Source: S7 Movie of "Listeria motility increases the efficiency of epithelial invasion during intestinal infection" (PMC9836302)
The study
The authors use two-photon imaging of explanted mouse and human intestine, plus computer simulations, to ask how the culture temperature and motility of Listeria (Lm) affect its encounters with the gut epithelium. Lm is known to make flagella at room temperature but not at 37°C.

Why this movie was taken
It shows the room-temperature culture (Lm-RT); a companion movie shows bacteria grown at 37°C. A fresh human ileal biopsy was opened with its epithelial surface facing up, kept in warm medium under slow flow and infected with 1x10^8 wild-type EGD Lm expressing GFP (green). Red fluorescent beads were added to control for drift. Blue is not defined in the caption; elsewhere in the study it is epithelial autofluorescence. The caption says dark oval areas are villi, on a dim red background that is hard to see here. The bright whitish patches are not identified. Single panel, 60 frames, clock 0 to 24.494 s (about 0.4 s per frame). Scale bar 30 µm.

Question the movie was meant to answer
How do Lm grown at room temperature behave near and at the surface of human intestinal epithelium?

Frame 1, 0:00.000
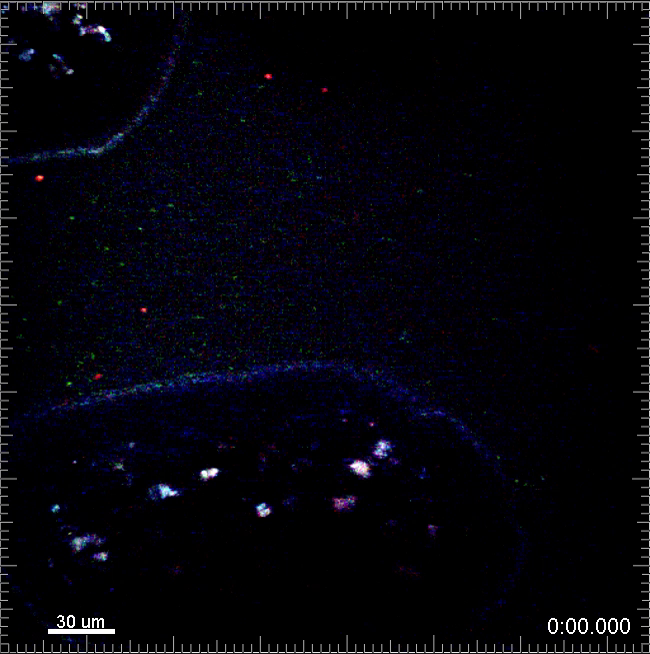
The lumen between two human ileal villi holds suspended Listeria that, in this still, show no obvious pile-up along the epithelium. Each villus is normally covered by a single sheet of enterocytes and mucus-secreting goblet cells over a lamina propria core. Here the thin autofluorescent rim probably marks the apical, brush-border side of that sheet. The bright clusters lie some 30 µm or more deeper in the lower villus, where autofluorescent lamina propria cells such as macrophages would fit, though their identity is a guess.

Listeria can enter human enterocytes when its InlA binds E-cadherin, which intact junctions mostly hide, so a bacterium must first reach the surface and find an accessible site. Growth at room temperature lets it build flagella, and those already assembled could keep working for a while in warm medium. The experiment asks whether such cells swim to the surface, and what they do there.

GFP-positive specks are scattered through the roughly 100 µm gap, with a few close to the lower rim; the faintest cannot be told from detector noise. One frame cannot separate swimming from drift or Brownian motion, or contact from attachment; the beads will help expose movement caused by flow.

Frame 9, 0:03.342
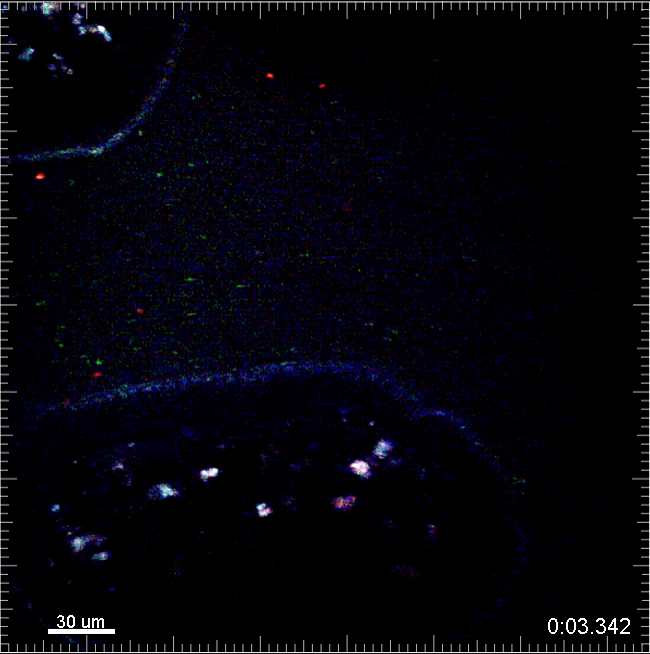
At least one Listeria swims past the lower epithelium in this interval, so flagella built at room temperature still work in warm medium. From about 2.1 to 3.3 s it travels some 9–10 µm at 7–8 µm/s, having probably come along the surface about 8–10 µm above the rim; it then turns away into the lumen. A bead within a few micrometres of its path shifts less than about 1 µm, so no shared current carries it, and Brownian motion would move a rod only 1–2 µm in that time.

Motion is uneven across the population. Most other GFP-positive cells cannot be matched across the interval, and many appear or vanish between frames, as cells crossing a thin optical section would. One candidate near the upper villus stays within a few micrometres for about 2 s, slow enough for Brownian motion or mucus restraint, and specks on the flank of the lower villus recur in nearly the same spot and might be held there.

A second cell close to the lower epithelium near 2 s cannot be followed clearly. The tissue holds still; most beads shift about 2 µm or less, but a dim mid-gap bead drifts about 5 µm. Neither epithelium accumulates bacteria.

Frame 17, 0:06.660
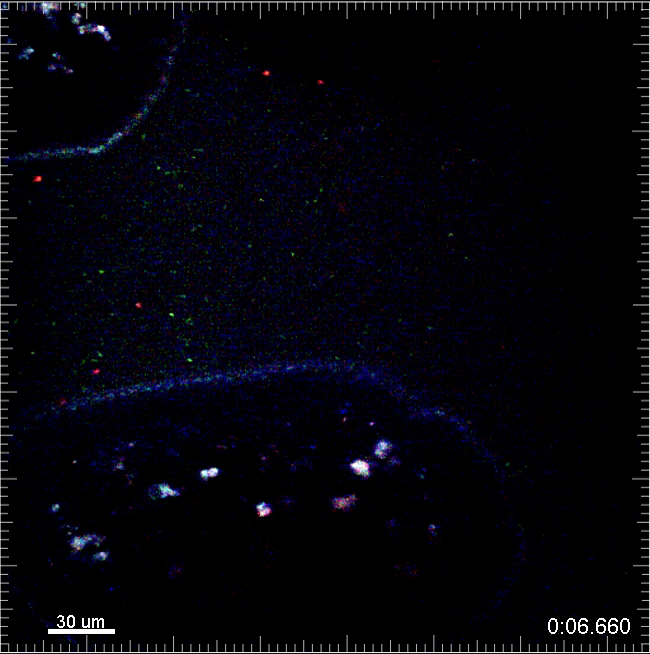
The Listeria that swam off the lower epithelium now stops, about 20 µm above it. From roughly 3.7 s it stays within about 2 µm for the rest of the interval, often as two joined lobes that change orientation, so it may be a dividing cell, a pair, or two cells that met. A run followed by a long halt fits a swimmer that pauses, or one caught in mucus; the frames cannot choose.

Other bright Listeria also linger. The candidate near the upper villus is still there at 6.660 s, having crept only about 3 µm toward that epithelium, while a bead tens of micrometres away creeps a similar distance the same way, so gentle drift could carry both. Another cell, about 30 µm above the lower epithelium, settles within a few micrometres for the last 1–2 s.

A bacterium close to the lower rim stays within about 3 µm until about 5.4 s, after some 2.5 s there. A spot then appears about 6 µm farther along and the cell is lost, so it may have swum off; firm attachment is not shown.

Flow is uneven: beyond the lower villus, one bead crosses at roughly 7 µm/s, while those between the villi barely move. Mucus or sheltered fluid probably slows the gap.

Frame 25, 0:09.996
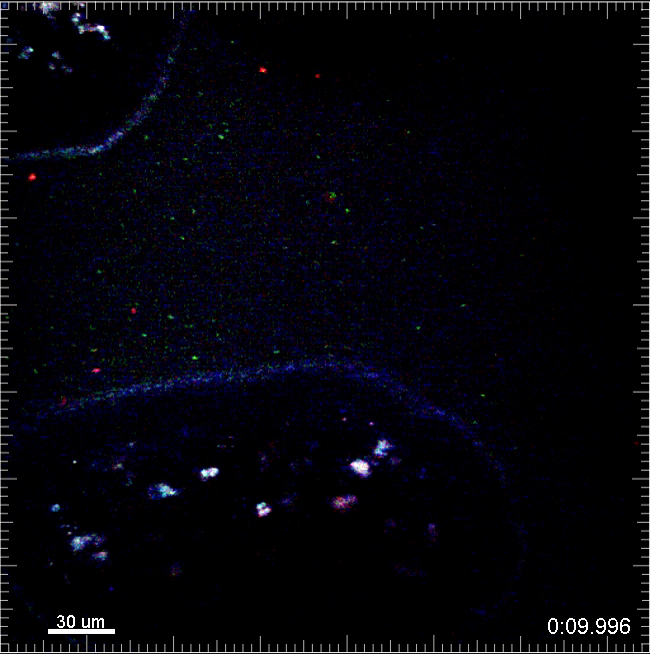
Another Listeria swims, this time from the upper-villus side of the gap into its middle. It covers about 17 µm between 6.7 and 8.7 s, near 8 µm/s, then slows. A cell only about 4 µm from its starting point stays within about 2 µm, so the fluid there is not carrying bacteria at that speed.

A slow group persists beside such swimmers. The bacterium about 30 µm above the lower epithelium is still there, and another hovers 8–9 µm above the rim, each wandering only a few micrometres. Brownian motion alone would be enough, so these cells are probably not swimming productively now. Loose restraint in mucus is also possible, but the second cell's gap from the rim argues against direct binding to the enterocytes.

Fluid motion depends on place: two beads at the lower epithelium stay put, whereas one bead in mid-gap drifts about 4 µm and a dim one farther out 6–7 µm. From about 8.3 s, a bacterium appears beside that dim bead and shifts with it, through shared drift or sticking.

Other Listeria still appear and vanish, probably partly by leaving focus, and neither epithelium gains a build-up.

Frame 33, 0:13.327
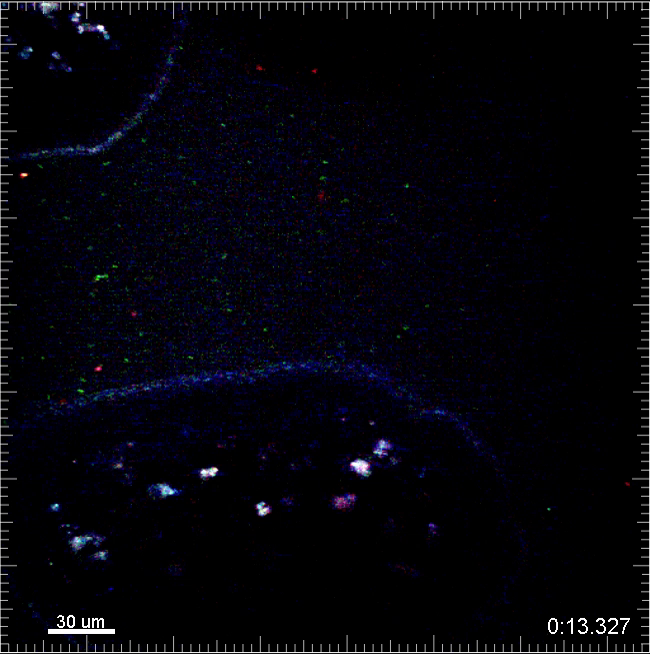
Listeria now show a clear run and stop. One cell, resting 12 µm from a bead near the upper villus, sets off at about 10.4 s, covers 17 µm in 1.7 s at about 10 µm/s, and from 12.1 s stays within about 3 µm. The bead creeps only a few micrometres the other way, so this is swimming rather than drift.

A second cell moves about 9 µm in 1.2 s, near 7 µm/s, straight to another Listeria, and the two lie together by 12.9 s. They were clearly separate a second earlier, so this is an encounter rather than the tumbling of daughters that never parted. Whether they have stuck is not yet clear.

The cell beside the dim mid-gap bead separates more slowly, opening a gap of about 8 µm over 3.3 s while the bead drifts about 5 µm inward. That weakens sticking; hindered swimming or shear between depths could part them.

The cell hovering 8–9 µm above the lower epithelium stays throughout, and another now lingers 12–13 µm above the rim. Bright specks on the lower villus flank are no longer evident, weakening my idea that they were held there. Neither epithelium gains a visible layer of bacteria.

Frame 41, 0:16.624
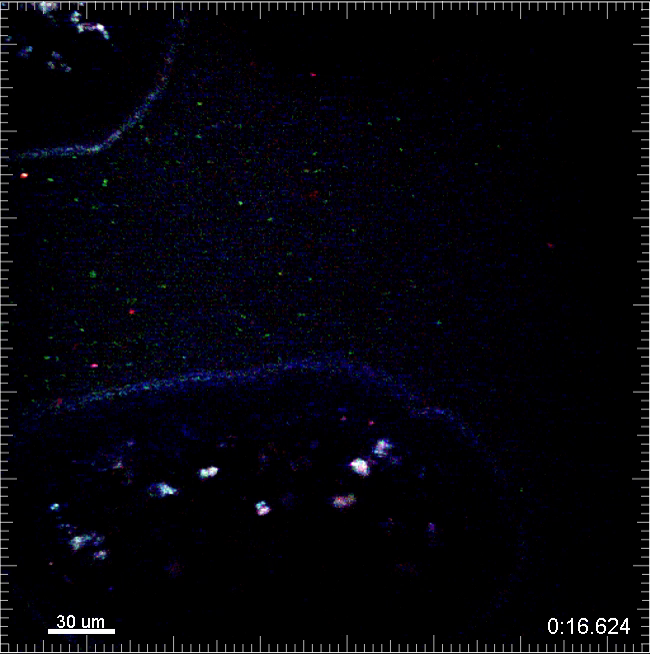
A Listeria swims toward the lower epithelium but stops short of it. From about 14.1 to 15.8 s it covers roughly 17 µm at about 10 µm/s, then holds still for the remaining 0.8 s about 26 µm above the rim. A cell some 12 µm from its stopping point moves only about 1 µm, so local flow does not explain the run.

The two cells that met at 12.9 s remain together for another 3.3 s, repeatedly changing orientation before compacting to one spot, perhaps by turning end-on or because one leaves focus. After arriving separately, they have probably adhered or tangled. Together they shift only 3–4 µm, while nearby beads creep 1–2 µm, so the joined cells make no obvious progress.

Two other cells keep lingering over the lower epithelium, about 8 and 12 µm above the rim. Brownian motion could suffice, but the first has now stayed about 10 s in a thin section, so mucus may help to hold it.

Beside the dim bead, the gap widens only from about 8 to 10–11 µm, and a second cell beyond recedes similarly. Shared shear explains this better than swimming. Neither epithelium gains a persistent bacterial layer.

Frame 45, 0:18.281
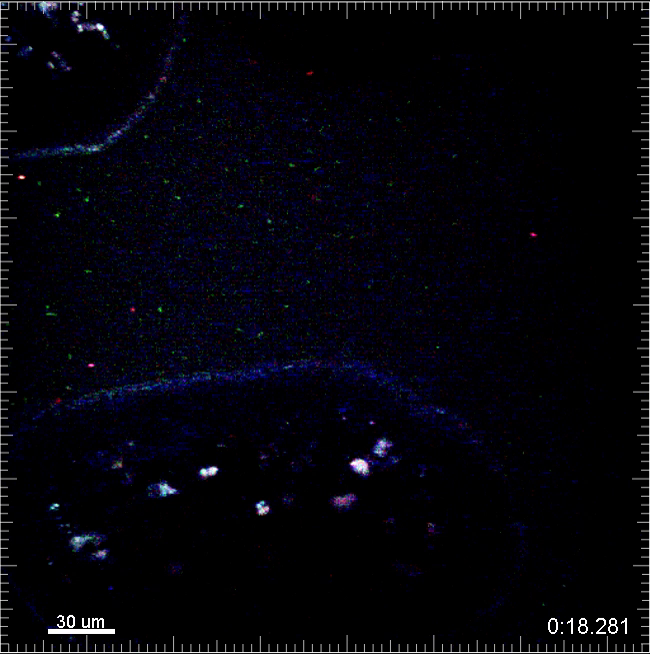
A Listeria swims across the slow population about 25 µm from the upper villus. It covers 16–17 µm in the whole 1.7 s, near 10 µm/s, passing within about 5 µm of a bacterium that creeps only 4–5 µm the opposite way. No common current could produce both movements, so this run needs flagellar thrust.

Many other cells still behave like passive particles. Two bright cells in mid-gap and another nearer its mouth each stay within about 2 µm, about what a non-swimming rod in warm medium would wander by Brownian motion, although loose mucus restraint is possible. The two cells lingering over the lower epithelium can be found until about 17.5–17.9 s, still 8–10 µm above the rim, without touching it.

Brighter beads in the gap creep only 1–1.5 µm, while one outside it travels about 9 µm, near 6 µm/s, steadily and obliquely toward the gap. The intervillous fluid therefore still looks sheltered.

Swimmers at 10–20 µm/s jump roughly 4–8 µm per frame and are easily lost among neighbours, so the runs I can follow are probably a minority. Neither epithelium gains a persistent bacterial layer.

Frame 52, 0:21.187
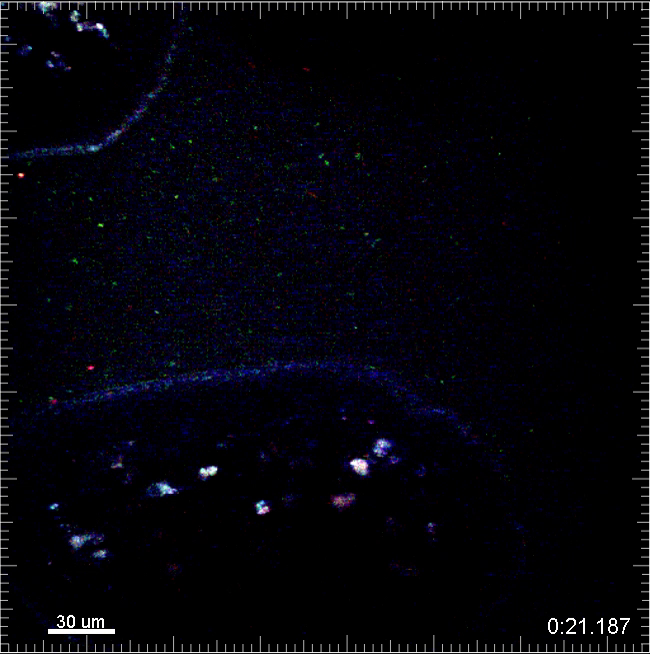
The run-and-stop pattern continues. A Listeria on the inner side of the gap, nearly still at 18.7–19.1 s, runs about 12 µm at 7 µm/s until 20.8 s and then holds its place. The dim bead about 14 µm away creeps only a few micrometres over the interval. The cell that swam near the upper villus also slows, gaining only about 6 µm more before it stops by about 19.5 s. Stops may be motor pauses, turns out of the plane or brief capture in mucus.

Slow cells persist alongside. A bright mid-gap cell shifts under 1 µm, and another, probably the one I followed beside the dim mid-gap bead, shifts about 2 µm, as Brownian motion would allow. The second cell's distance from that bead holds near 12 µm, which weakens steady shear, since shear should have kept widening the gap; a passing local current may have parted them earlier.

The fluid contrast persists: bright beads in the gap creep 1–2 µm while the bead outside covers about 14 µm, near 5 µm/s, dimming as if leaving focus.

Two dimmer cells about 15–17 µm above the lower epithelium recur until 20.8 s without clearly approaching it. No lasting contact or bacterial layer appears at either epithelium.

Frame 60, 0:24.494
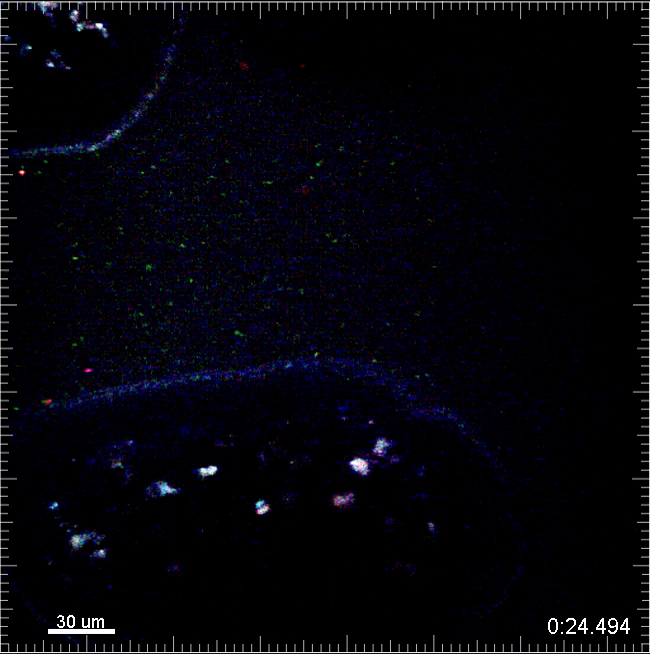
Listeria now both travel along and linger at the lower epithelium. From about 22.4 s one cell advances about 11 µm in 2.1 s just above the rim, toward the villus tip, at about 5 µm/s. That is much farther than Brownian motion would usually carry it, and another bacterium only 9 µm farther into the lumen stays within about 2 µm, so flow along the wall is an unlikely cause. It is probably swimming and may be scanning the surface: in other work, hydrodynamic and steric effects keep flagellated bacteria beside walls.

Nearer the villus tip, a second cell appears at the rim at 21.2 s and is found within about 3 µm of that spot in most frames to 24.5 s. This is the longest near-contact at the end of the movie. It could be early adhesion or mucus capture, and 3 s is too short to show binding or entry.

In mid-gap, a cell at rest until 22.0 s sets off again, covering about 8 µm in 1.7 s, so at least some resting cells keep working flagella. Others stay slow; one remains within about 2 µm throughout. The population is mixed, and no bacterial layer has formed after 24.5 s.

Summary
Flagella built during room-temperature growth could let Listeria swim to human ileal enterocytes, where invasion requires accessible E-cadherin. Here, GFP-positive bacteria stay scattered between two nearly still villi, and some of them swim. Runs of about 8–17 µm at 5–10 µm/s recur: beside the lower epithelium (2.1–3.3 s), across the gap (6.7–8.7, 10.4–12.1, 14.1–15.8, 16.6–18.3 and 19.1–20.8 s) and along the lower epithelium (22.4–24.5 s). They point in different directions while nearby cells or beads hardly move, and several end in stops. Between them, many bacteria wander only a few micrometres over seconds, as Brownian motion or loose mucus restraint would allow. Two separate cells meet at 12.9 s and stay together for at least 3.7 s.

Beads show that the gap is sheltered, though not uniformly: most creep below 1 µm/s and a dim mid-gap bead averages about 1 µm/s inward, while beads outside travel at roughly 5–7 µm/s. Neither epithelium gains a persistent bacterial layer.

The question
Room-temperature Listeria keep swimming in the warm human explant, but not all swim at once: they alternate runs and stops, amid many slow cells. At the epithelium, one swims past and turns away (about 2–3 s), one lingers near the rim for about 2.5 s (until 5.4 s), one probably travels along the surface (22.4–24.5 s), and one stays at the rim near the villus tip (21.2–24.5 s). I saw no clear lasting attachment, invasion or build-up. In the companion 37°C movie, the same automatic tracking finds almost no straight runs over 5 µm in 1.7 s (2 tracks, no more than chance, against 14 here), which supports motility as the difference, from one movie each. Speeds here are below the 20 µm/s median reported near glass (PMC10470941), perhaps because mucus slows them or because fast runs are missed. Frames 0.4 s apart in one plane cannot separate departure from loss of focus, so the swimming fraction remains unknown.

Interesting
1. The intervillous space appears sheltered. Mucus or villus geometry might shield bacteria from luminal flow and make motility or diffusion more important for reaching enterocytes. The speed contrast is fairly secure; its cause is not. Volumetric bead tracking at several flow rates, with labelled mucus and mucolytic treatment, could separate these causes.

2. Listeria stop for seconds between runs, and one resting cell sets off again at 22.0 s. They may pause their motors, turn out of the plane or be briefly caught in mucus; permanently slow cells may lack working flagella. Confidence is good that runs and stops occur, low on why. Faster three-dimensional tracking with labelled flagella and mucus would help.

3. Two Listeria meet and then tumble together (12.9–16.6 s). If swimming lets cells collide and stick, small groups might reach the epithelium together; mucus tangling is an alternative. Confidence is moderate that they arrived separately, low that they adhered. Two-colour mixed populations and higher-resolution imaging would test this.

